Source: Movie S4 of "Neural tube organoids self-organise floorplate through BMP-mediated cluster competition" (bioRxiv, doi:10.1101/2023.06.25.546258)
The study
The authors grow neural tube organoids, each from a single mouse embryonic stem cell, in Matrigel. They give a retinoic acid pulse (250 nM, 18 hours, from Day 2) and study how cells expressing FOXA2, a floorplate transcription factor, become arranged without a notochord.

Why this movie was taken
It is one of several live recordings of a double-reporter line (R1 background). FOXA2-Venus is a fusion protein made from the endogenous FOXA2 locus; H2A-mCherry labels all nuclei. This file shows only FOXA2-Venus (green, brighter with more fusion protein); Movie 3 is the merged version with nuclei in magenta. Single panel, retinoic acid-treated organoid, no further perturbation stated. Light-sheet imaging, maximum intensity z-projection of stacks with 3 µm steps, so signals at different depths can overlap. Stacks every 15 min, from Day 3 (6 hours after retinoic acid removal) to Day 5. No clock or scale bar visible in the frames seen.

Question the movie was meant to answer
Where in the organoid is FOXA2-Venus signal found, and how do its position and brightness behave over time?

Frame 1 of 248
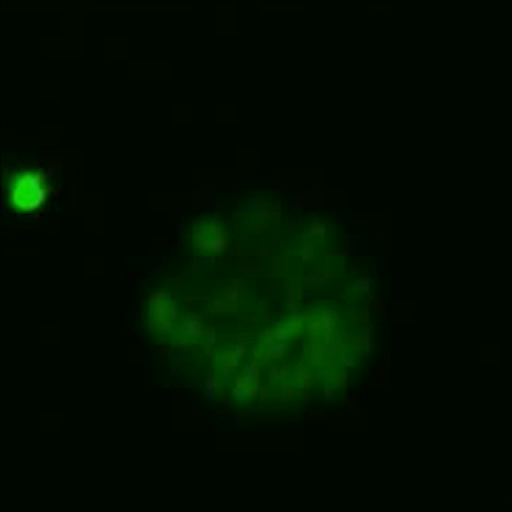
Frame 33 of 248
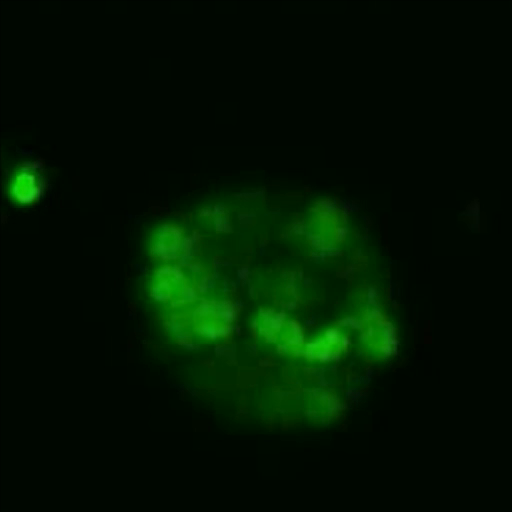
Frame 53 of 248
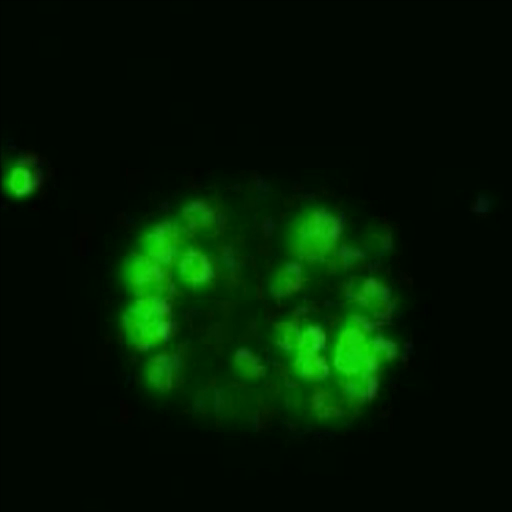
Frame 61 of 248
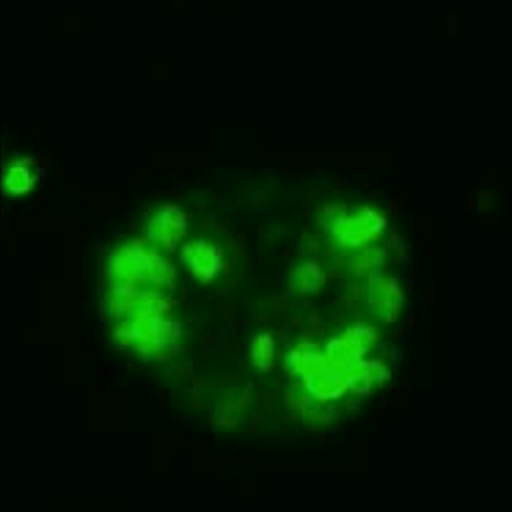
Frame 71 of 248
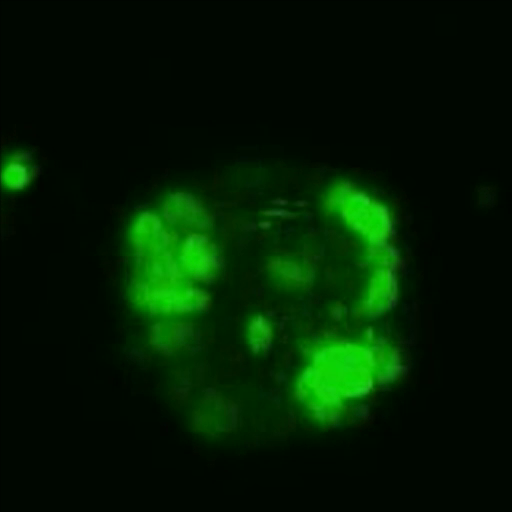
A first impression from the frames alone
The first strongly FOXA2-positive cell and the early weak patch lie on the flank that finally wins. Seen: frame 1 has its broadest weak patch on this flank. At frames 15-29 one cell there is the brightest in the organoid. The chain at frames 33-36 and the cluster at frames 43-53 occupy nearly the same place, and the only lasting domain ends on this side. Note 1 discounted the early bias because the patch dimmed, and the summary looked only at cluster size. Inference: being first to reach high FOXA2, rather than being large, may decide the winner, as expected if positive feedback gives a head start. With three candidate sites, coincidence is quite possible, and rotation between frames 15 and 43 could break the apparent continuity.

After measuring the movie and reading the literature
Early brightest cell sits on winning flank, unproven
In one organoid the first cell to look strongly FOXA2-positive sits where the final floorplate cluster later grows, but the lead disappears when the signal is divided by the nuclear marker and the hours-long leader in a second organoid lay elsewhere, so a head start is not shown to pick the winner.

Three tests would decide whether a head start picks the winner: 3D lineage, ablation of the early cell, and a correlation over many organoids. None can be run on these files. One weaker test, dividing FOXA2 by the nuclear marker, came out against the idea.

Neural tube organoids begin with scattered FOXA2-positive cells, form several clusters and usually keep one. The first reader proposed that the survivor grows where the first strongly positive cell appeared.

In raw projected brightness this is largely right for this one organoid. The winning flank is first over threshold in 26 of 33 settings and holds the brightest spot at 18 of 18 time points from frame 14 to 35. Its place runs on into the chain at frames 31-36, the group at 43-53 and the compact mass at 56-65, with little in-plane rotation. Individual cells are lost around frames 36-39, so this is continuity of place, not descent.

Other measures disagree. The lead is only a few frames at low thresholds. Mean FOXA2 is higher on the left, losing flank from frame 13 to 24. Divided by H2A-mCherry, the winning flank is first in 0 of 24 settings and never leads from frame 14 to 35; measured at the raw peaks, the left is higher at 15 of those 18 time points. This ratio is imperfect, because projection can mix depths and dim edges raise it, but the raw lead cannot be taken as more FOXA2 per nucleus. The frame-1 weak patch also covers the bottom, which fades.

A second organoid, Movie S2, is mixed. Its first bright spot lies at 103-109 degrees and its final mass at 98-103 degrees, but the brightest peak stayed about 70 degrees away at all 11 sampled points from frame 18 to 48. Thus the first site agrees in 2 of 2 organoids and the hours-long leader in 1 of 2; rotation in S2 was not measured. S6 shows sorting and cannot test this.

Figure 2D already plots this organoid: total signals of the survivor and the main rival overlap until roughly 20-25 hours, then part. The text retrieved does not analyse first or brightest cells and leaves the role of FOXA2 level open. In gastruloids, a different system, dispersed early Foxa2 did not seem predictive of the T pole.

The ordinary reading is favoured: several cells rise nearly together and the outcome separates later. With two organoids, coincidence is a sufficient explanation. A head start remains possible, at about 13-15%; cause and mechanism are untested.

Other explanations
1) True head start: first or highest FOXA2 biases the winner. For: raw lead 26 of 33 settings, 18 of 18 time points; first-site agreement 2 of 2 organoids. Against: 0 of 24 after H2A division; hours-long leader agrees in only 1 of 2 organoids; no early lead in the paper's total intensity. No lineage, ablation or many-organoid test. About 15%.
2) Optical or overlap effect makes the right peak look brighter. For: H2A at the right peak is also higher (red channel 78-108 vs 62-84, f10-31), and f16 and f23-25 show two touching objects. Against: flank-mean H2A is equal early (R/L 1.03), so there is no broad illumination bias. About 15%.
3) Out-of-plane rotation or cell movement breaks the link between early and late sites. For: projection only; identities lost f36-39. Against: smooth positions and little in-plane rotation. About 5%.

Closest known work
Nearest, opened: the source preprint 10.1101/2023.06.25.546258, same organoid and cluster traces; what is left as new is only the raw peak-level lead of one flank in the first hours. Its Discussion cites gastruloid work where early Nodal/BMP variation and position precede the WNT heterogeneity that sets the posterior pole, and intestinal organoids where YAP1/DLL1 symmetry breaking sets the crypt; those papers were not opened.
PMC11607688 (passages opened): same question in gastruloids; dispersed Foxa2 does not seem predictive of T polarisation. Different tissue and pole marker.
Not opened, openings only: PMC13082785 (single-cell Shh response against fate in zebrafish), PMC11501038 (floor plate source modelling), PMC10369253 (human spinal-cord-like organoids). The search did not return a journal version of the source.

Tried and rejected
- My earlier draft said 'first' failed; counting all settings shows the raw lead holds in 26 of 33, so that was corrected.
- H2A division: reverses the ranking; not decisive because of projection and edge effects.
- Mean signal: right ahead f1-9, left f13-24, right clearly from f35.
- In-plane rotation: small in green; the H2A estimate is noisy, with one unreliable 26.5 deg step at f73. A first script failed on a library argument and was rewritten.
- Single-cell backtracking through f36-39: not possible by eye.
- S6: no clean extinction.
- Cannot be run here: 3D lineage, ablation, correlation over many organoids.

